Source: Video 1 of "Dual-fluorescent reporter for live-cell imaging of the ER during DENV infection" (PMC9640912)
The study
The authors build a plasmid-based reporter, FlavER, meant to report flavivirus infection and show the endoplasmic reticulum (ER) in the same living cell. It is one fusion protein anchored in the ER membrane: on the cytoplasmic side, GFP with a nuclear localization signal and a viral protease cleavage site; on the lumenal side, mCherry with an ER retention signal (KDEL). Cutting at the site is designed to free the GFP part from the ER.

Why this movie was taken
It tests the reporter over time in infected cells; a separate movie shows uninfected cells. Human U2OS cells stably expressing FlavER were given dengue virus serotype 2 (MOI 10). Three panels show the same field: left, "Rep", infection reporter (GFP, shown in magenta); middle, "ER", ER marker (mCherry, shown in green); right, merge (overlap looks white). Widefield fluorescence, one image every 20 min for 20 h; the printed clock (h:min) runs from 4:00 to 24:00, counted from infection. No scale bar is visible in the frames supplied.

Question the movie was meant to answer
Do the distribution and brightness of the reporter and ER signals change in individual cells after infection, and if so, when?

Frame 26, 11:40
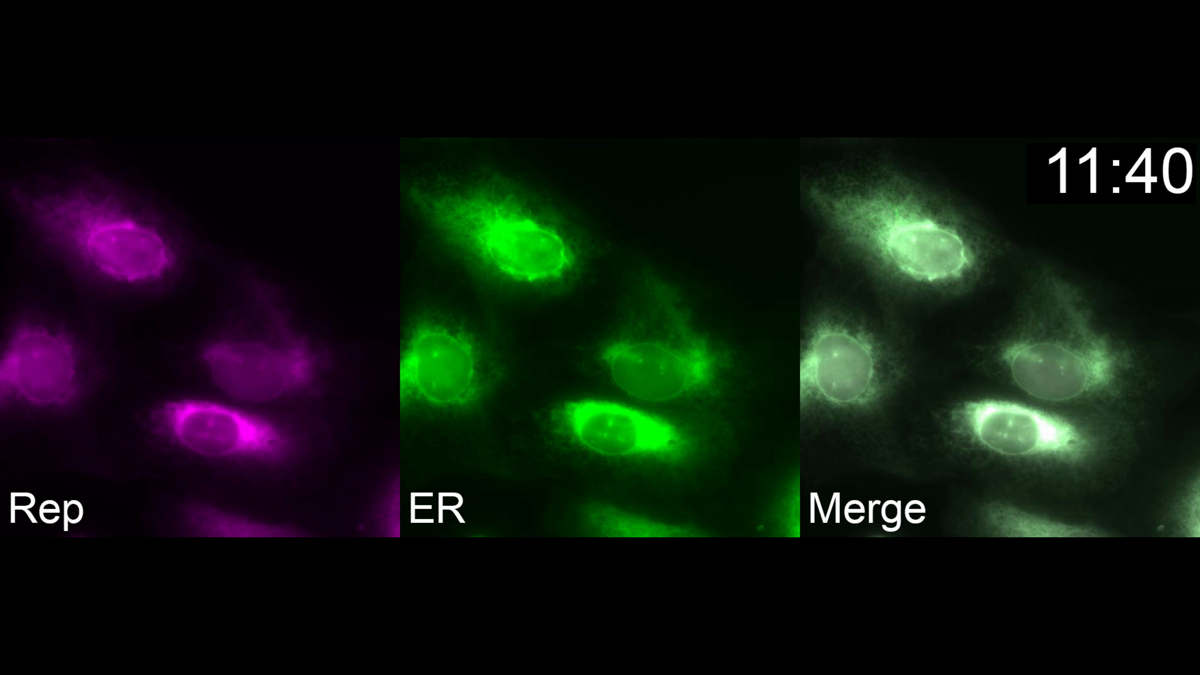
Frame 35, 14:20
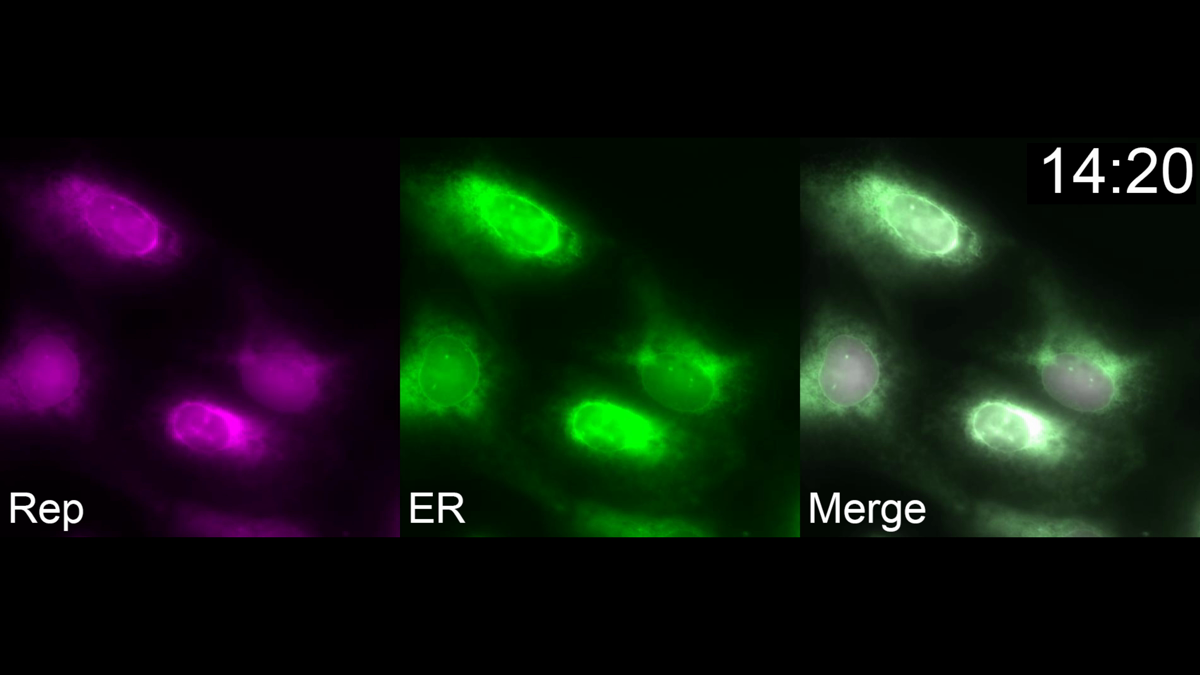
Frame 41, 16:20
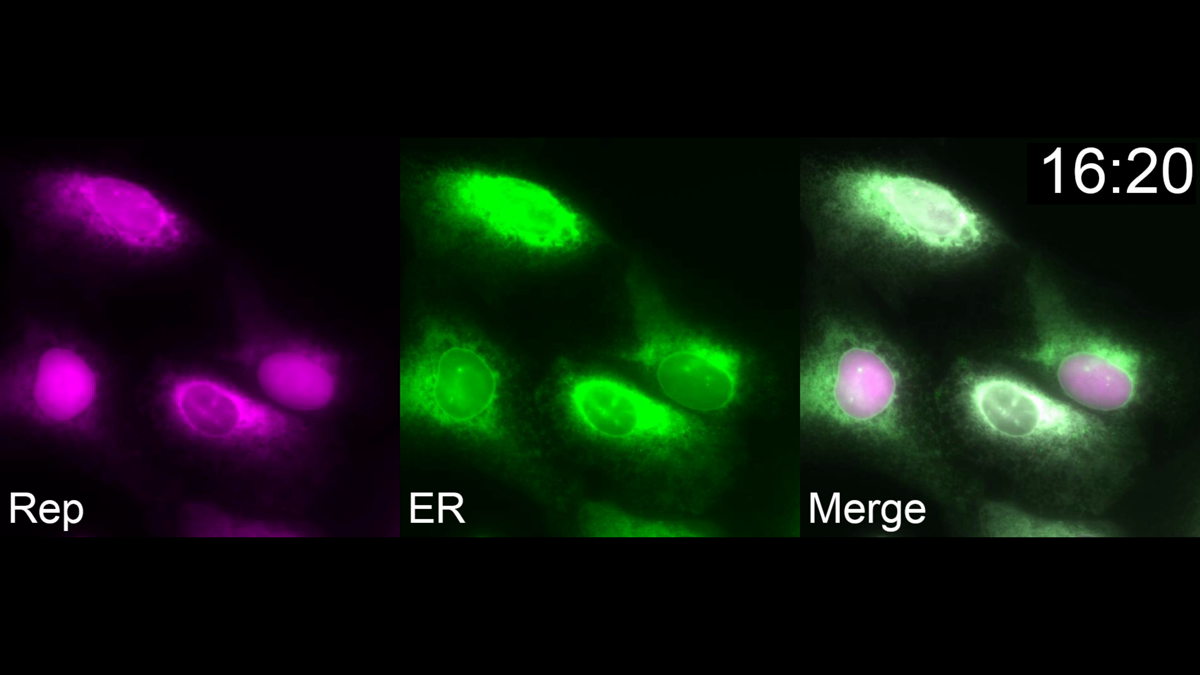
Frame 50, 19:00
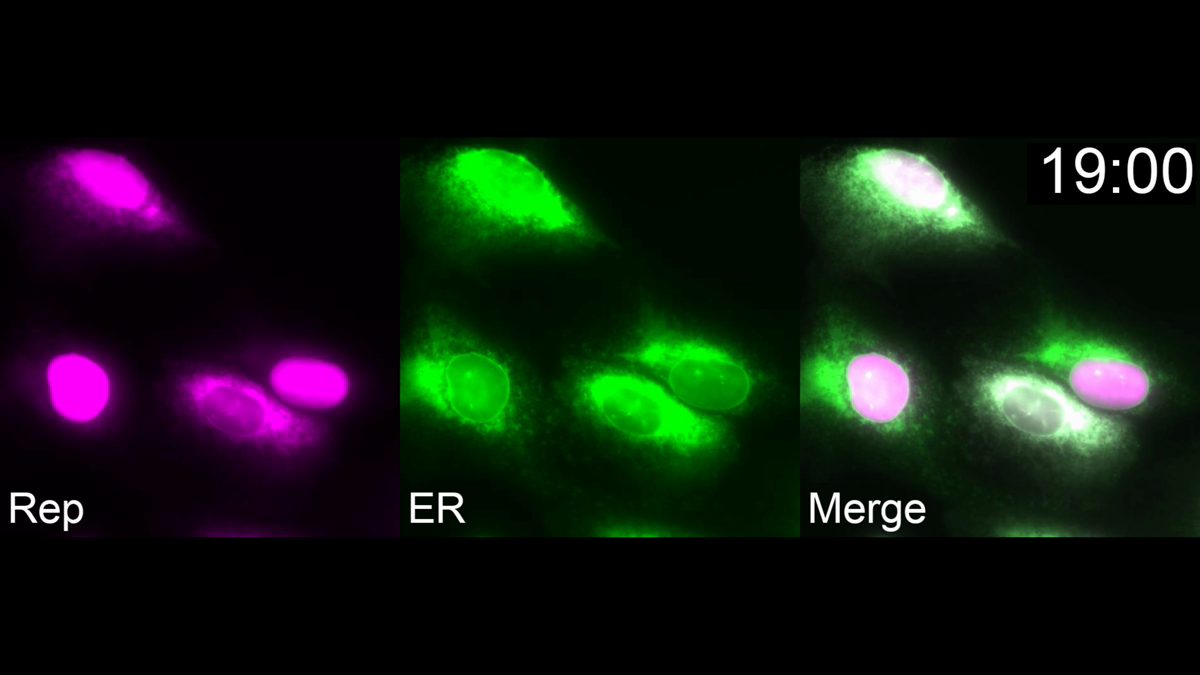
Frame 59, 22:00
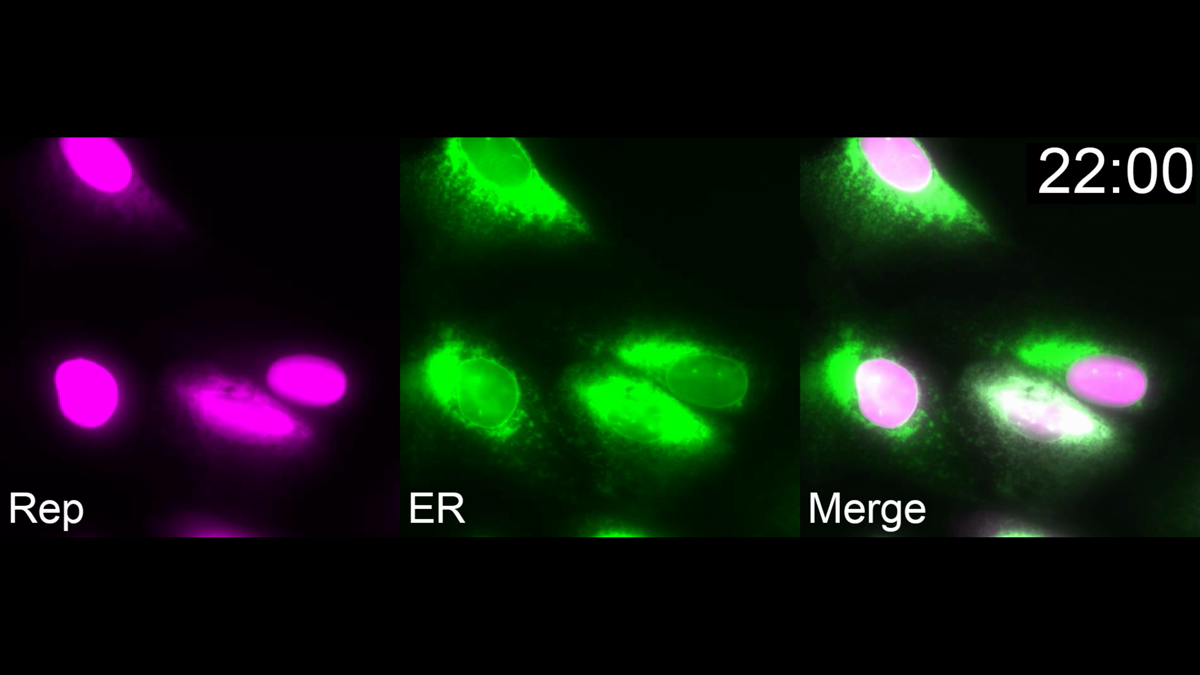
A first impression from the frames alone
Released GFP seems to exceed what the early ER pool could obviously supply. Frames: these two cells have dim GFP before about 10:00, yet their nuclei later fill to display saturation, while mCherry in the cells grows much less dramatically. Inference: simple relocation concentrates GFP, but the size of the gain suggests continued synthesis plus a longer life for freed GFP than for the membrane fusion, which may be turned over by ER quality control. Concentration from a wide thin ER into a thick nucleus, or infection-driven expression, could also contribute. If turnover differs, nuclear brightness reports stability as well as protease activity.

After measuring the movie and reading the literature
Bright nuclei mostly reflect moved and newly made GFP
In 2 of 2 dengue-infected cells measured, the nuclear reporter brightens over 3.5-fold before the display clips, yet whole-cell GFP relative to the ER marker rises only 1.2-1.3-fold, close to 2 uninfected cells, so relocation plus continued production explains most of it, and longer-lived freed GFP remains untested.

What could not be tested comes first. No experiment here measures how long intact or freed GFP lives, and nuclei clip on the display from about frames 41-45. One measurement also leans against my reading: during conversion, GFP/mCherry per cell rises 1.09-1.19-fold in 2 of 2 converting cells, against 1.01-1.07-fold in two unconverted neighbours and two uninfected cells. That 2-17% excess shrinks with looser masks, so some may be geometry, but it is not excluded as real.

The contrast the first reader saw is there. Before clipping, nuclear GFP rises 3.6-fold in 2 of 2 cells while mCherry in the same discs rises about 1.6-fold. But a translocation reporter is built to do this. GFP and mCherry are made as one chain (Figure 1), so the fair test is the whole cell. There the ratio rises only 1.26-1.33-fold (left) and 1.20-1.28-fold (central). Two of two uninfected cells rise 1.21-1.23-fold over the same hours with no nuclear filling, and their field's offset-free slope climbs too. Most of the surplus therefore needs no protease. Why the colours drift is unknown; the paper's averaged uninfected nuclear ratio falls slightly instead (Figure 7C), and same-field neighbours drift less (1.12-1.17-fold).

Relocation is seen directly: cytoplasmic GFP/mCherry falls from about 0.62 to 0.52 in 2 of 2 converters. Net accumulation is also seen: mCherry grows about 1.3-1.6-fold in both, in line with Figure 8A. Whether that is synthesis or slower loss is inferred. The early pool falls short of the final nucleus in 1 of 2 cells, the left, which is cut by the frame edge; the central cell shows no shortfall. With the measured growth, the left gap roughly closes (inference).

By eye, blots show full-length and intermediate bands weakening as freed GFP appears, with no obvious total gain (Figure 6A; YFV lane of Figure 5A). This is a population result, not single cells.

The source paper, all eight figures of which were opened, plots the nuclear rise and ER rise but no whole-cell budget. Cleavage-driven stabilisation is established for another NS2B3 substrate, DGAT2, and a coronavirus sensor shows large nuclear gain as its normal readout.

Verdict, limited to two cells in one infected field: ordinary reporter behaviour. Continued accumulation is supported; longer life of freed GFP is untested and at most a small contributor before clipping.

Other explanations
Probabilities are as the main cause of nuclear filling; the best explanation holds 0.75.

A. Freed GFP-NLS lives longer than the membrane fusion. For: conversion-timed excess of 2-17% in 2 of 2 converters; early-pool shortfall in 1 of 2 cells (cropped). Against: most of the whole-cell ratio rise also occurs in 2 of 2 uninfected cells; excess shrinks with looser masks; no obvious total-GFP rise on blots by eye. Never tested directly. 0.1 as main cause; about 0.2 as a real minor contributor.

B. Infection boosts expression of the fusion. For: Figure 8A shows more ER rise in infected than mock averages. Against: it raises both colours alike, so it cannot shift the ratio; mCherry also grew in uninfected cells (1.1x A, 1.4-1.5x B, the latter near the frame edge). 0.07 as main cause; plausible contributor.

C. Colour-specific drift (bleaching, maturation, display or background). Explains most of the slow ratio rise (about 0.7 for that), not nuclear filling (0.02). Against: the paper's averaged mock nuclear ratio falls slightly (Figure 7C), the opposite of this movie; unresolved.

D. Clipping, cropping and cell shape. For: clipped nuclei, left cell re-entering the field, mask dependence. Against: 3.6x nuclear gain precedes clipping in 2 of 2 cells. 0.03 as main cause.

Other or mixed: 0.03.

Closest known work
Nearest: PMC9640912 (source; opened, all figures). Same field; nuclear gain and ER rise already plotted. Left over: a whole-cell GFP/mCherry budget in 2 converting cells, which is a check rather than a discovery.
- PMC12336820 (same group, 2025; passages opened): same reporter family, nuclear intensity and cleaved/total blots. No reporter half-life in the passages returned; it discusses DGAT2 stabilisation by cleavage.
- PMC11203561 (passages opened): coronavirus ER-to-nucleus sensor, 14-fold nucleus/cytosol change read as translocation. Different protease.
- PMC11499588 (passages opened): NS2B3 cleavage makes the DGAT2 product longer-lived, shown by cycloheximide. Same principle, host protein, tested directly.
- PMC11614287 (search abstract only): dengue cleavage reporters in mosquito cells; turnover not mentioned there.

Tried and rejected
- Early black-level clipping hiding dim GFP in the main movie: rejected, colours are linear to near background.
- Recovering clipped nuclei from the merge: failed, same scale. From the halo: only a rough range.
- Claim that the uninfected drift covers all of the surplus: narrowed, because the conversion-window test showed a small excess in 2 of 2 converters.
- Late totals of the upper cell: not used, it leaves the field and clips in mCherry.
- Literature searches for infection-driven promoter induction and ERAD-based stabilisation of freed reporter GFP: nothing matching.
- Blot densitometry: not possible in the sandbox; blots judged by eye.

